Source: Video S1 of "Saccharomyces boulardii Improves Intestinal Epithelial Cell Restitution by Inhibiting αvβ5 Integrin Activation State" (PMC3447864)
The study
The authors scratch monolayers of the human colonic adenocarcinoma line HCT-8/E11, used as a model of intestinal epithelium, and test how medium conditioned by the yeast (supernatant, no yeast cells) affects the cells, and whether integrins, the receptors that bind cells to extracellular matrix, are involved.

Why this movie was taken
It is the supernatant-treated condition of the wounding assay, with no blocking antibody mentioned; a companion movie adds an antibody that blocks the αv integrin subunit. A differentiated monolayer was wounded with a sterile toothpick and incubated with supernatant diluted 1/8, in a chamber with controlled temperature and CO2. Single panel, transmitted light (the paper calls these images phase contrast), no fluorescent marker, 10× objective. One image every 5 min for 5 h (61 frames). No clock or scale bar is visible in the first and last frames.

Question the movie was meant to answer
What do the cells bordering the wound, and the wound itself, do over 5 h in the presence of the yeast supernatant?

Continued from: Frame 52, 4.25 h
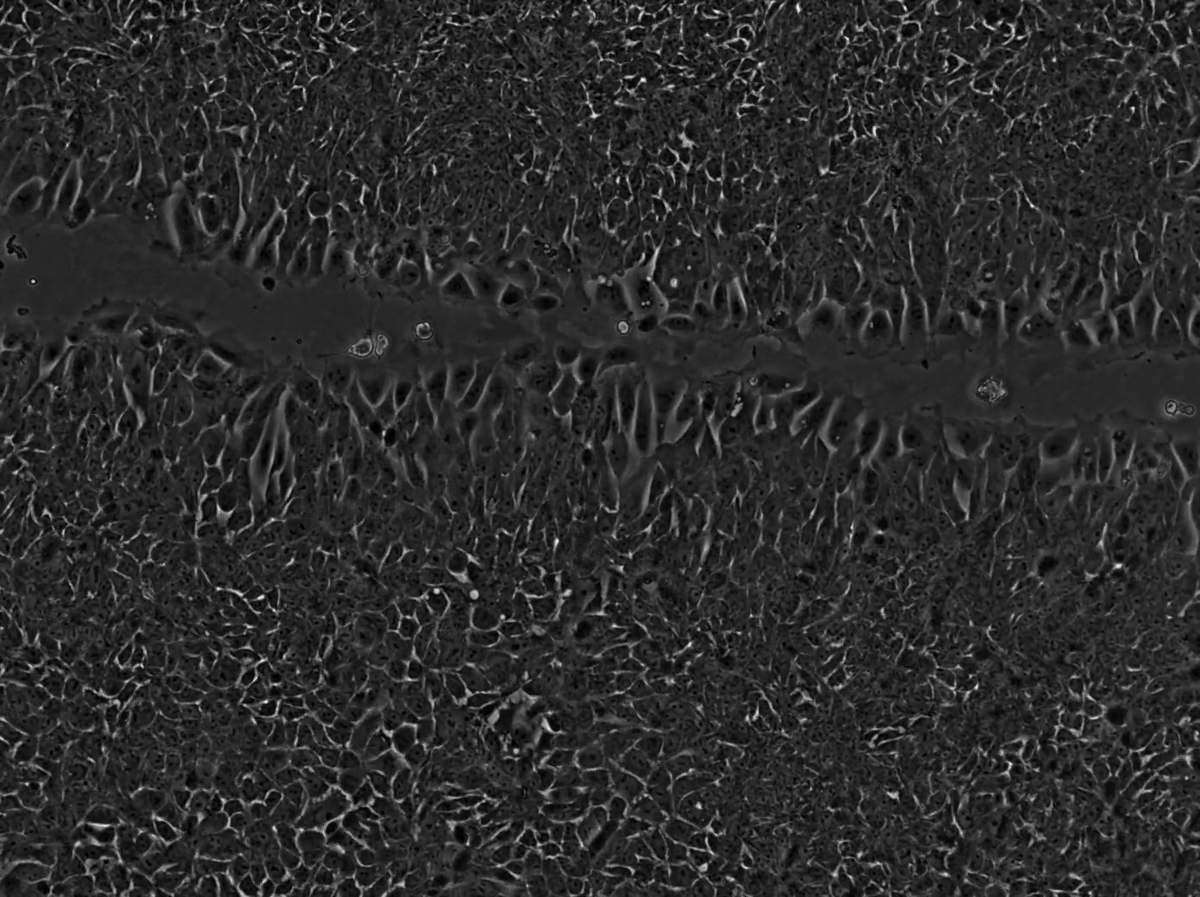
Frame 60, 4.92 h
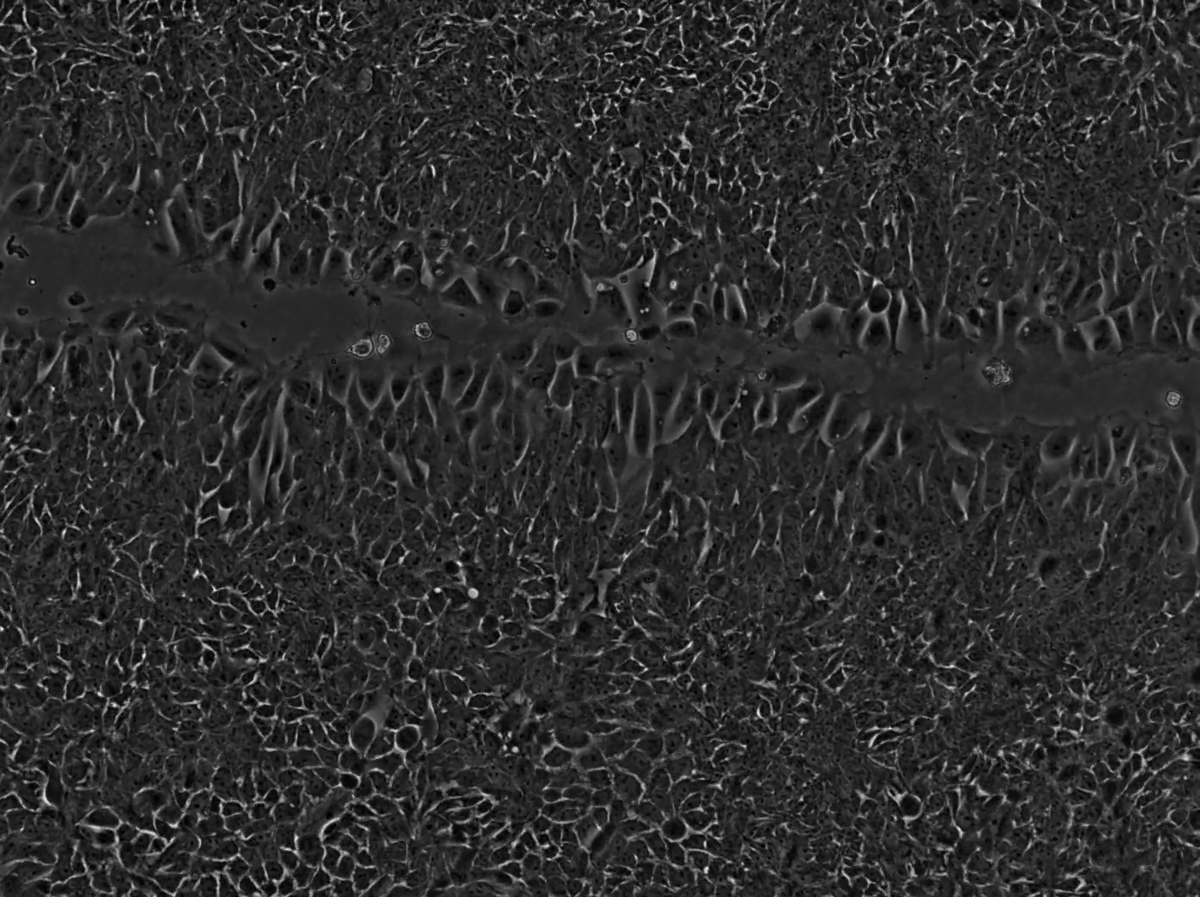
The border cells keep spreading slowly, and after almost 5 h they have taken up roughly two-thirds of the wound's width without closing it. In the central wound, flat sheets from opposite fronts now seem to touch or overlap in places, but no line of cell bodies spans the gap. This fits slow restitution by anchored lamellae; whether the yeast supernatant speeds it cannot be judged without an untreated movie.

Behind the left-centre lower front, a follower region that showed only thin lines gained a smooth pale wedge by 4.58 h and kept it. Deeper, a dark cell acquired a similar wedge on its wound-facing side by 4.50 h, with a cup-shaped rim. Both suggest stretching or slit opening under tension, although rounding of the cell could do the same. Cells nearby go on dividing: pairs of dark profiles with a bright cleft replaced single cells at 4.33 and 4.50 h, and a two-lobed cell near the wedge separated into two by 4.92 h. An irregular bright-edged patch persisted until about 4.83 h, then lost most of its contrast within 5 min, probably as cells flattened or closed together.

Most bright bodies in the gap stayed nearly in place, apparently caught there.

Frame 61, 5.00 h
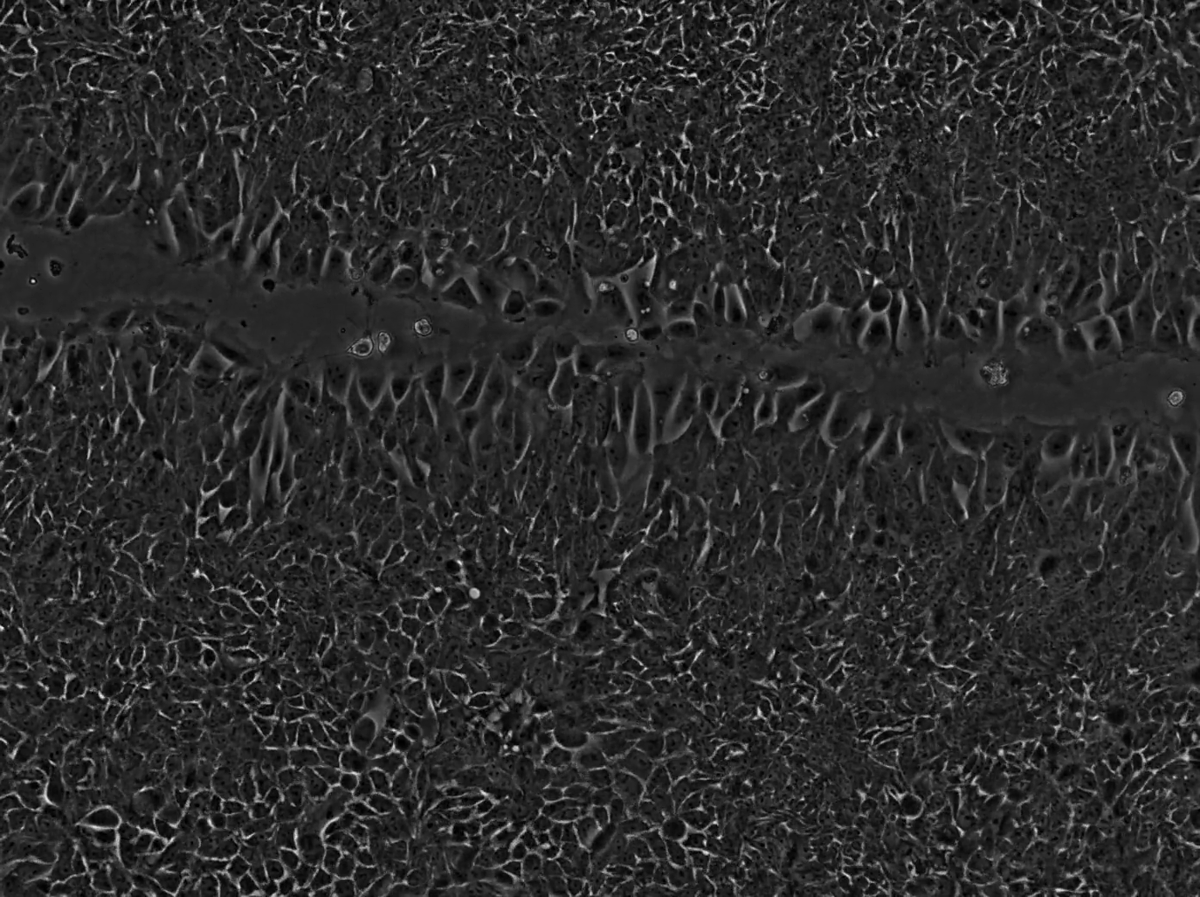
The border cells take no resolvable step in this last interval, so the wound ends narrowed but open. In its central part, flat sheets from the two fronts seem to touch or overlap in places, though nothing here reports whether junctions have formed. Long boundaries still run back from the lower front, so followers stayed coupled to leaders to the end. Over 5 h this is slow, cohesive spreading; what the supernatant contributes needs an untreated control.

Deeper in the lower sheet, one cell has almost certainly divided. Beside the dark cell with the pale wedge, a round, bright-rimmed cell has been replaced within 5 min by two smaller round profiles lying side by side in the same place, as expected of mitotic rounding followed by cytokinesis. The pair just below it, separated one interval earlier, is still two cells. A division this far from the margin would add cells to the sheet but little to closure.

A dark body in the left gap shifted abruptly, again behaving as loose material.

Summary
HCT-8/E11 cells narrow this wound as a cohesive sheet. In other epithelia, actin polymerization pushes out lamellipodia, integrin adhesions give traction and junctions pull followers along; none of these molecules is visible here. At 0 h the gap was open between two nearly parallel margins. Thin lamellae reached ahead of the lower front by 0.42–0.67 h, and by 1.25 h border-cell bodies on both sides had advanced about one cell width. Half the gap was gone by 2.5 h; advance then slowed, and by 5 h about two-thirds to three-quarters was gone. Both margins contributed almost equally, the lower one earlier. In the centre, opposing flat sheets end touching or nearly so, while the wound stays open on both sides. Long, wound-facing boundaries kept followers attached, and elongated cells now form a band several rows deep. Meanwhile cells kept dividing: at least three dozen round cells, mostly behind the front, were replaced within minutes by paired profiles.

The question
With yeast supernatant present, border cells spread lamellae, bring their bodies forward and stay joined to elongating followers; the wound narrows by about two-thirds or more in 5 h without fully closing. The frames at 0.00, 1.25, 2.50 and 5.00 h show this clearly. The descriptive question is answered for this one field. What the supernatant contributes is not answered without an untreated movie. In the companion field, captioned as the αv-blocking experiment, the gap measured in the same way loses only about 30%, with both margins slower from the start. That fits a need for αv integrins, but it is one field per condition, in a different and slightly wider wound.

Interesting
Followers elongate and creep toward the wound, about half as fast a few rows back and undetectably beyond about six rows. This could mean tension, or migration cues, relayed through junctions. I am confident of the gradient, less so of its cause. Laser cuts behind the front, traction microscopy or E-cadherin blocking would test it.

Bright boundaries thin to about half their area by 1.25 h on both sides of the wound, then recover and exceed their starting level by 5 h. Cells may flatten and then thicken or open slits, with possible effects on barrier function. Specks in the gap did not fade with them, which argues against focus alone. The companion field shows the same course, so it probably does not need αv; handling or medium change could be the cause. ZO-1 imaging, electrical resistance and an unwounded sheet would help.

Divisions continue in a monolayer called differentiated, including rows just behind the front, and also in the companion field. They probably add little to closure in 5 h, and nothing here shows that wounding or supernatant triggers them. A histone marker and a mitotic inhibitor would test their contribution. The centre comes closest to closing partly because it was narrower to begin with: advance was broadly similar along the wound.

